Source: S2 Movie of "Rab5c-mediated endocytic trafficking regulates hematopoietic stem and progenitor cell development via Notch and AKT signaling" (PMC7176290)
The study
The authors alter the activity of Rab5c, a small GTPase of the Rab family involved in endocytosis and early endosomes, in zebrafish embryos and cultured cells, and examine the development of blood stem and progenitor cells, which in zebrafish arise in the ventral wall of the dorsal aorta.

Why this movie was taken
It is part of the basic description of embryos injected at the one-cell stage with an antisense morpholino (MO) designed to block translation of rab5c mRNA. The label in the frames reads "rab5c MO". A companion movie (S1 Movie) shows an embryo injected with control MO. This is a single-panel, time-lapse, transmitted-light view of a live embryo; no fluorescent marker is described, so colours do not report a molecule. The embryo's age, the frame interval and the total duration are not stated, and no clock is printed. The file has 56 frames. Scale bar 100 µm.

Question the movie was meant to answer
What is blood flow like in an embryo injected with rab5c MO, for comparison with a control-injected embryo?

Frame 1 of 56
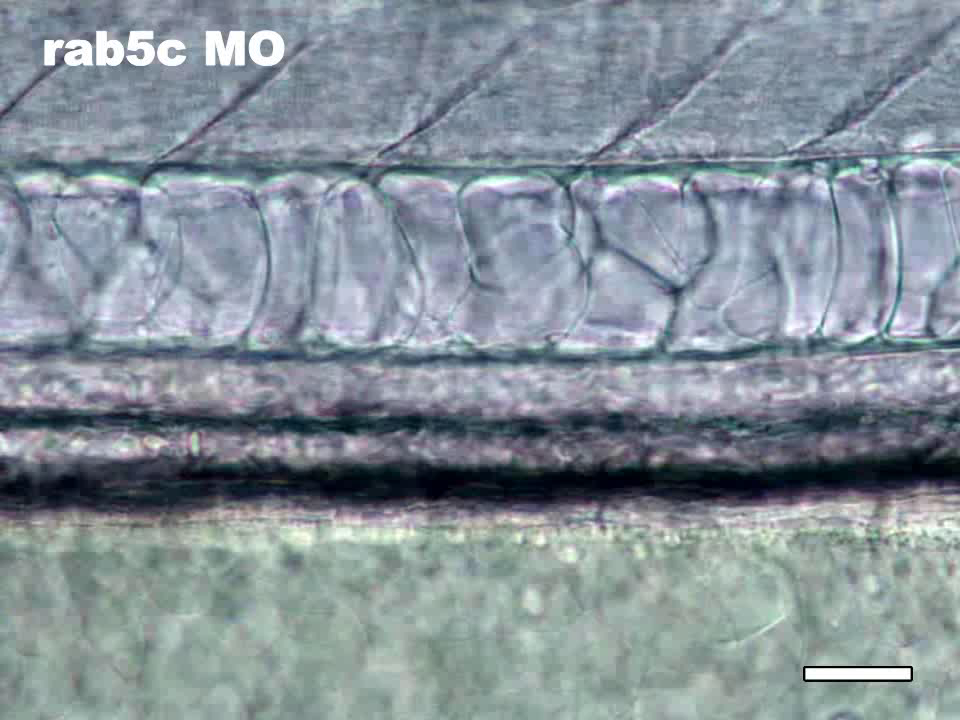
The trunk circulation of a zebrafish embryo runs just beneath the notochord, the stiff axial rod whose large, fluid-swollen vacuolated cells meet at thin curved walls here. Segmented muscle lies dorsal to it, divided by oblique myosepta, and granular yolk lies ventrally. From their position, the upper pale channel under the notochord should be the dorsal aorta and the lower one the posterior cardinal vein. Normally the heart drives blood tailward through the aorta, and it returns headward through the vein.

The aortic floor matters in this study because some of its endothelial cells become blood stem and progenitor cells. In other zebrafish work, flow promotes that step, so a circulation failure could indirectly reduce these cells. Rab5c helps direct endocytosed membrane and receptors through early endosomes. Blocking its translation therefore tests whether the embryo can still build and perfuse its vessels.

At this moment the trunk is well organised: the notochord cells are inflated, the muscle segments are regular, and both channels look open and hold grainy, cell-like contents, with several distinct refractile bodies in the presumed vein. These are probably blood cells, but one frame cannot show whether they are moving. Nor does it show how completely Rab5c was depleted.

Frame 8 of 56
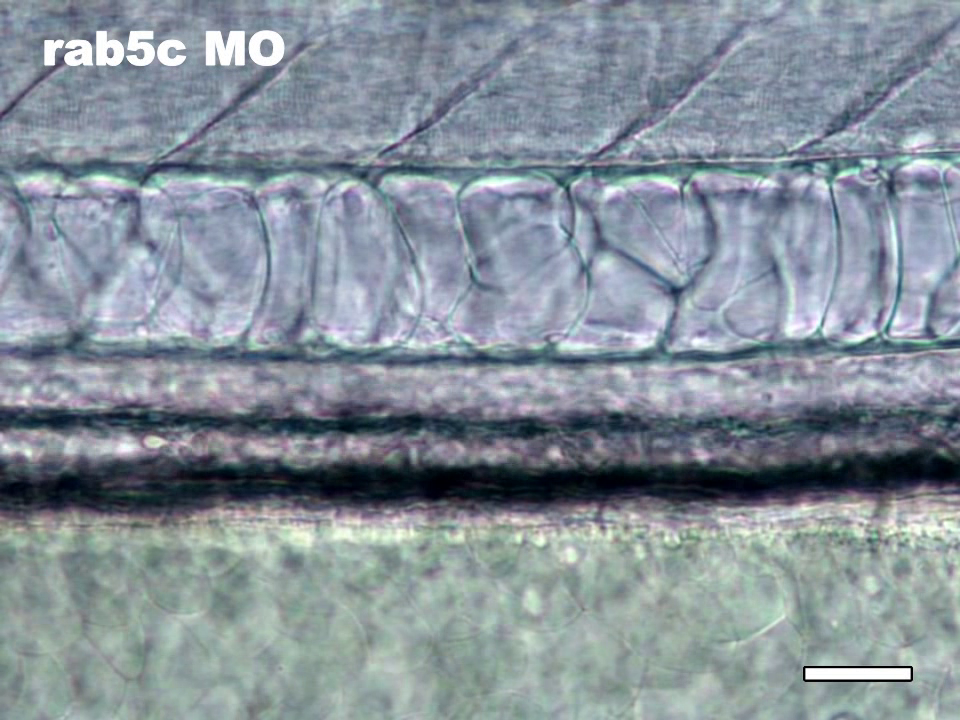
The heart is driving blood tailward through the aorta of this rab5c MO embryo in pulses, so Rab5c knockdown at this dose has not abolished perfusion. At frames 3–5 the aortic cells creep forward by only about 6–10 µm per frame, by the printed scale bar, and their outlines are legible. They then advance about 30 µm in the next frame and blur, the abrupt acceleration expected when a ventricular beat reaches the trunk. Tailward is judged from the backward slant of the dorsal myosepta, and it supports calling this vessel the aorta. The notochord walls and myosepta stay fixed, so embryo movement cannot explain the change.

Frame blending repeats a slow cell as a row of stripes, so the stripes do not count cells. Between frames 7 and 8 the contents of both vessels are replaced at once while the tissue shifts slightly, probably a skip in the recording and not a beat.

In the vein, a slim upright body fades from its place, but the oval one beside it stays put. I earlier called these probable blood cells; the oval one is not circulating freely, and may be a cell adhering to the wall or lying outside the lumen.

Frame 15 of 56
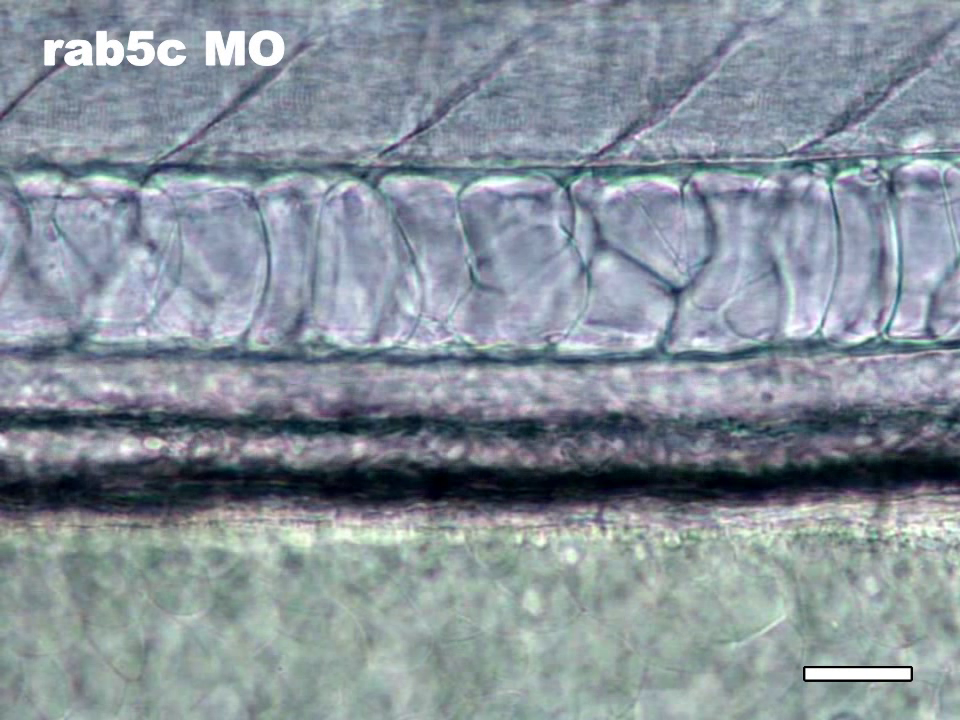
Blood in the aorta of this rab5c MO embryo is slowing after a beat. The cells keep moving tailward but cover less ground in each frame, about 46, then 38, then 31 µm over frames 10–13, and their outlines become legible as they slow. This gradual decline, after the sudden acceleration seen earlier, is the shape of an arterial pulse, in which blood runs on while the ventricle refills.

Between frames 13 and 14 the contents of both vessels are again replaced together, probably another skip, so the smoother column that follows cannot be timed as the next beat and no heart rate can be read.

In the vein, the few faint matches between frames point headward, opposite to the aorta, as expected for the posterior cardinal vein. Venous cells show no comparable slowing.

The oval body keeps its place while blood passes it, so it does not obstruct the vein. Both channels stay open, with no sign of stalled or pooled blood.

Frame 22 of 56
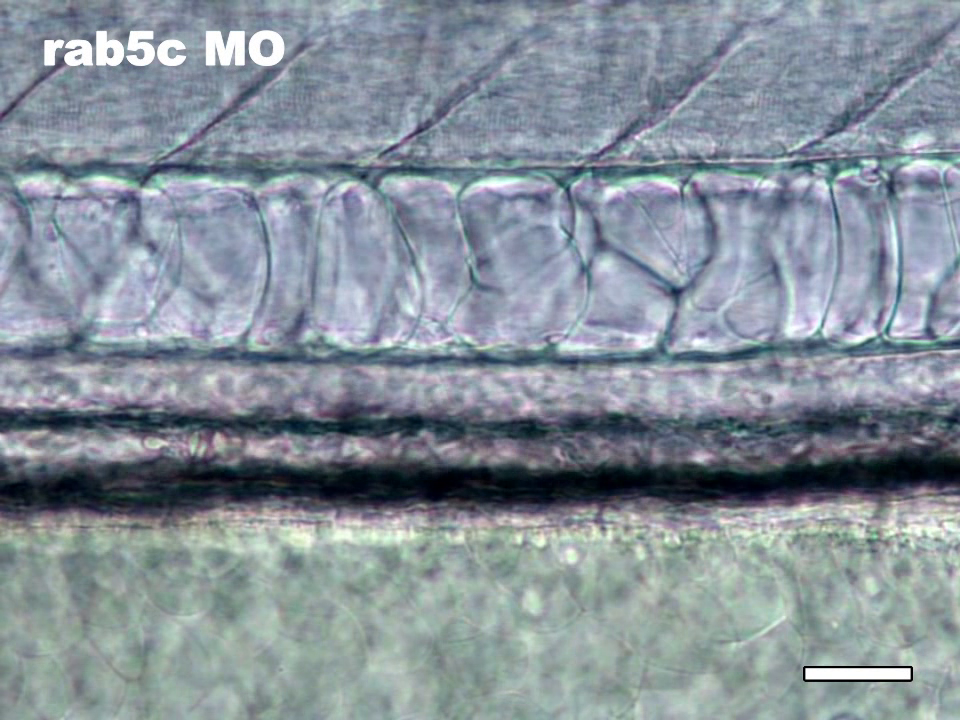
Blood in the aorta again loses speed between beats: cells advance about 38 and then 31 µm per frame at frames 17–19, still tailward, and rounded outlines become legible. The knockdown embryo's pump therefore keeps delivering pulses. The contents of both vessels are then replaced between frames 19 and 20, probably a skip, so the merged column afterwards is not evidence of a beat.

Beside the stationary oval body in the vein, slim upright outlines gather from about frame 16 and stay in nearly the same place to the end, across the skip. They are probably flattened red cells seen edge-on. Venous blood moves headward here, by faint matches between frames, which puts these cells on the upstream side of the oval body, as if they were queuing behind something that catches them.

Grain elsewhere in the vein keeps changing, so the hold-up is local and both vessels remain perfused. The upright body that faded earlier lay in about the same spot and may have been a cell held in the same way.

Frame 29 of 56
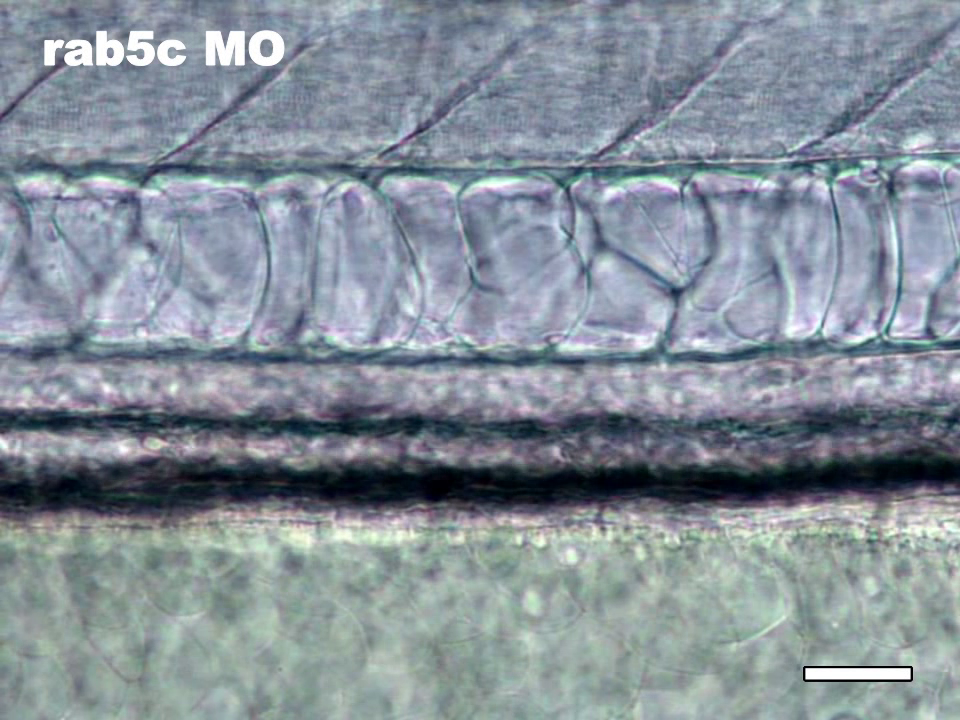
Aortic blood is still slowing after a beat as this interval opens: cells move about 43 and then 36 µm tailward per frame at frames 22–24, with clear rounded outlines. From frame 25 the column is smooth and cells can no longer be matched between frames, which fits faster flow.

The change falls where the contents of both vessels are replaced in one step and the surrounding tissue also shifts slightly, so the recording probably skips here. I therefore cannot say that a particular beat smeared the aortic column, nor that the vein and aorta changed at the same moment.

The slim upright cells upstream of the oval body hold position until frame 24 and are gone at frame 25, during the unrecorded time. Their loss, with the oval body unchanged beside them, favours red cells held temporarily and then released over a fixed structure. The oval body is probably adherent or outside the lumen. Both lumens stay open.

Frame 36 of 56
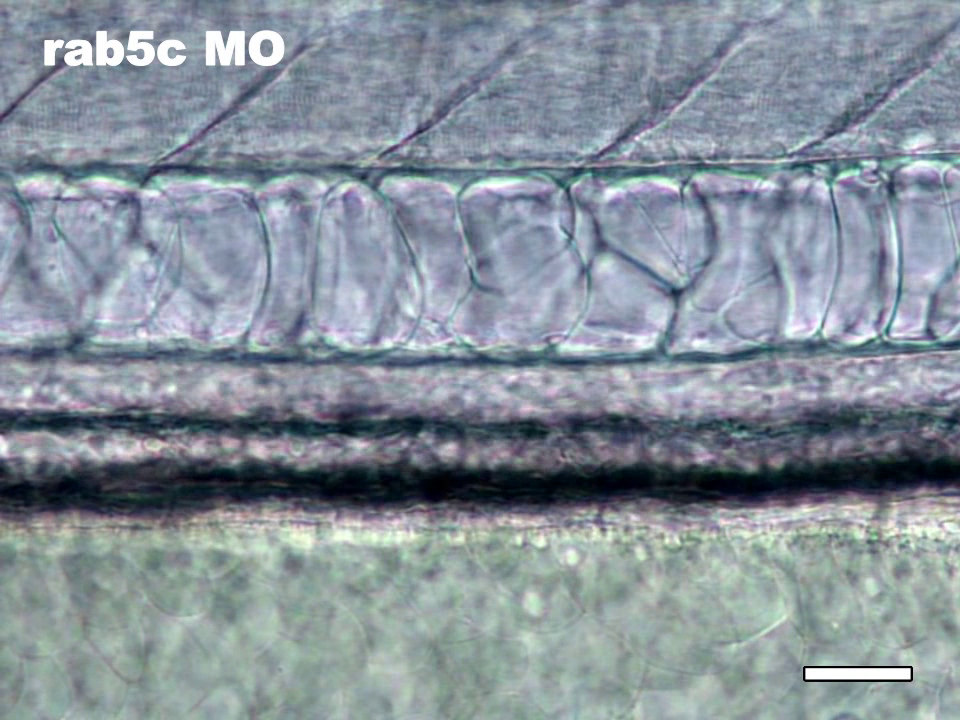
The heart takes aortic blood through a fast and then a slow phase in this interval. Cells advance about 48 µm tailward between frames 29 and 30, but only about 8 µm between frames 31 and 32, when rounded outlines and short rows of repeated stripes are legible. After that the outlines merge and cells can no longer be followed, probably because the next pulse has accelerated them. A probable skip at frames 30–31 separates the fast and slow readings, so the time between them is unknown.

Venous blood does not appear to pause with the aorta: the faint match at frames 31–32 still points headward, at roughly 40 µm per frame. A vein fed through many small connecting vessels would be expected to flow more steadily than the artery.

Beside the oval body, curved outlines now lie where slim upright ones were held before. Because their shape differs, they are more likely other cells passing or catching there than a fixed structure. The oval body itself never moves, and neither vessel narrows or stalls.

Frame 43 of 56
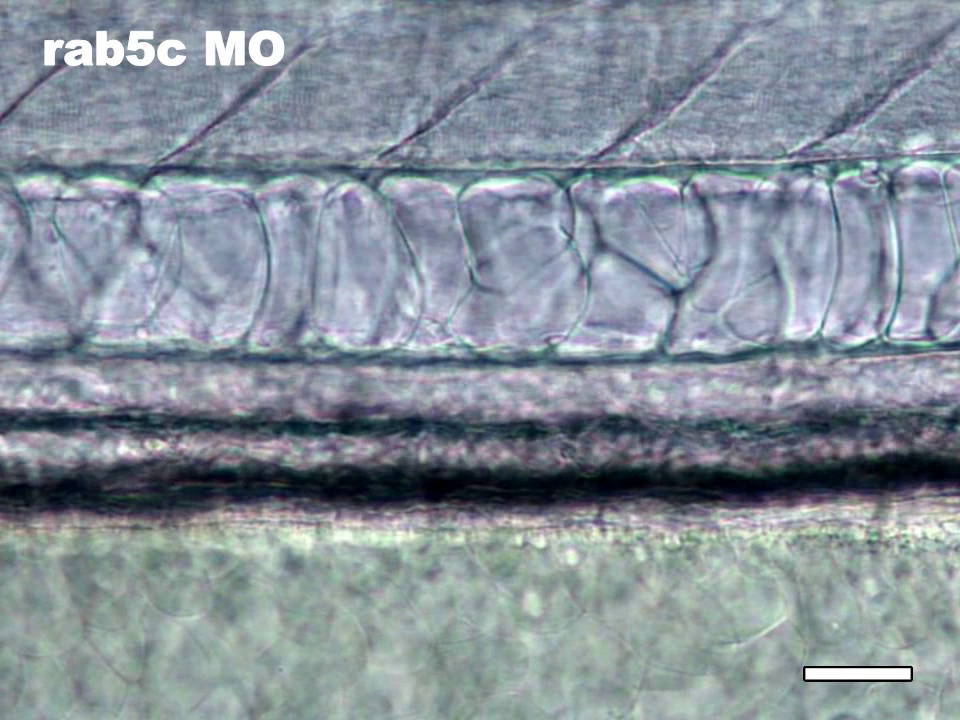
A new beat reaches the trunk of this rab5c MO embryo late in the interval. Aortic cells are nearly at their slowest between frames 40 and 41, moving only about 8 µm tailward, with separate oval outlines along the column. In the next frame they jump about 47 µm and soften, the sharp upstroke of an arterial pulse. The earlier changes, at frames 36–37 and 39–40, replace the contents of both vessels at once and are probably skips in the recording.

Venous cells keep moving headward by faint matches, roughly 37 µm per frame as the aorta accelerates, so nothing shows the vein slowing with the artery.

Slim slanted outlines appear in the vein well away from the oval body. They are probably flattened red cells seen edge-on, so similar shapes beside the oval body need not be a fixed structure. The oval body itself stays put. Both lumens remain open and filled with cells, and perfusion persists despite the knockdown.

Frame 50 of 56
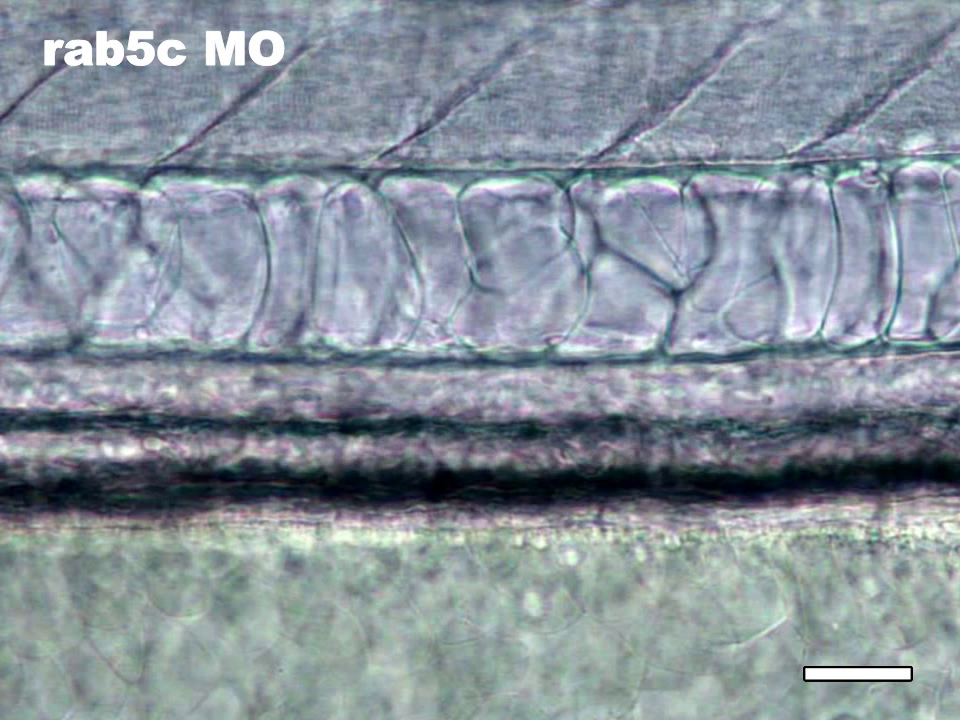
The interval captures the aorta running down and being driven again. Blood cells move tailward by about 25, 19, 10 and then 8 µm per frame over frames 45–49, so they nearly stop late in the interval. They then leap about 50 µm by frame 50 as the next beat arrives. This is the clearest heartbeat cycle so far, recorded without a break. The change at frames 44–45, just before it, replaces both vessels' contents and is probably a skip. Venous cells drift headward, and nothing shows them stopping with the aortic cells.

A small dark body in the ventral half of the aorta keeps its place throughout while blood streams past, as it has since the first frame. It could be an adherent cell, part of the wall, or something in overlying tissue. The aortic floor is where blood stem cells emerge, but it shows no bending or budding, so I would not call it one.

Neither vessel narrows or stalls, so the knockdown leaves pulsatile perfusion intact here; whether its speed is normal needs the control.

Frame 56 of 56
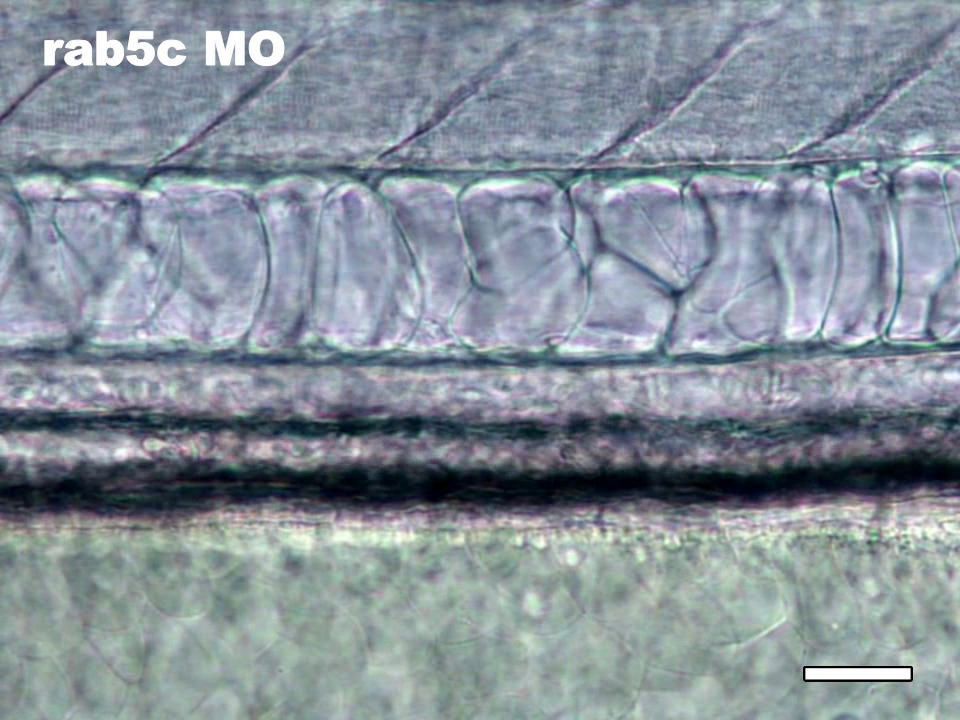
Blood in the aorta of this rab5c MO embryo passes from a faster phase into a slow one as the movie ends. Cells advance about 25–36 µm tailward per frame over frames 51–55 and only about 9 µm at the last step, so the heart is still driving pulsatile flow. The evenly spaced upright stripes at the end are mostly single slow cells recorded several times by frame blending, so I would not count cells from them.

Venous cells move headward at roughly 35 µm per frame in this interval and do not slow at the last step, when the aorta does. The vein therefore carries a steadier return flow, probably because the small connecting vessels damp the pulse.

A slim upright body again lies just upstream of the stationary oval body for most of the interval while the surrounding grain changes. With earlier ones having come and gone at this spot, it is probably another red cell held there for a time.

Both vessels remain open and perfused to the last frame. The knockdown therefore did not abolish trunk circulation here, making absent flow an unlikely cause of any blood stem cell defect. Subtler changes in speed or shear need the control, and the extent of Rab5c depletion remains unmeasured.

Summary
The heart drives blood through the trunk of this rab5c MO embryo in two parallel vessels beneath the notochord. Cells in the upper one move tailward, as in the dorsal aorta; cells in the lower one move headward, as in the posterior cardinal vein. Head and tail are judged from the slant of the myosepta.

Aortic flow is pulsatile. Cells advance only 6–10 µm per frame, by the scale bar, at frames 3–5, 31–32, 40–41, 47–49 and 55–56, but about 30–50 µm in faster phases. The clearest cycle is frames 45–50: 25, 19, 10 and 8 µm, then 50. Venous cells move about 37 µm per frame and are no slower while the aorta slows; this signal is faint, and gives no support for a delayed venous pulse.

At about every sixth frame both vessels' contents are replaced at once and the tissue shifts slightly, probably where recording time is skipped. The control movie shows the same breaks, so this rhythm is not a heart rate.

An oval body in the vein stays in place throughout, with red cells caught upstream of it at times. Neither vessel visibly narrows, stalls or pools blood, and notochord and muscle remain well organised.

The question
Blood flow is present and sustained in both trunk vessels, pulsatile in the aorta and steadier in the vein. The control embryo shows the same directions and a pulsing aorta. Its venous cells move about 29 µm per frame, so venous flow is not visibly reduced by the knockdown. Its slowest measured aortic steps are longer, 12–18 µm, which may be ordinary variation.

Circulatory failure is therefore an unlikely cause of a blood stem cell defect in embryos like this one; in other zebrafish work, stopping the heartbeat does impair these cells (PMC6105311). The comparison is limited to one embryo each, and assumes equal frame intervals, which are not stated. True speed, heart rate and shear cannot be given. The bar also makes the notochord about 150 µm deep, which seems too large, so distances are best read as relative. Rab5c depletion is unmeasured.

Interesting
1. The notochord keeps large, inflated vacuoles, which are lysosome-related organelles filled by membrane fusion (PMC7012607), and the muscle segments are regular. In an earlier study a rab5c MO gave U-shaped somites and a shortened axis (PMC4294769). Partial knockdown or the other three rab5 genes may explain the milder picture; that is a guess. Measure Rab5c, compare vacuole volumes with controls, and deplete the paralogs together.

2. An oval body in the vein resists flow, and slim red-cell outlines come and go on its upstream side, held for example through frames 16–24 and gone at 25. It could be an adherent blood cell, a bulging endothelial cell or something outside the lumen that indents it. I am sure it is stationary, but not what it is. Confocal imaging of endothelial and red-cell reporters would place it, and more embryos would show whether knockdown matters.

3. A small dark body stays in the ventral half of the aorta from frame 1 to the end. It could be an attached cell or overlying tissue; I have low confidence that it is a stem cell precursor, as no budding is visible. Longer imaging with endothelial and runx1 or cmyb reporters would test this.

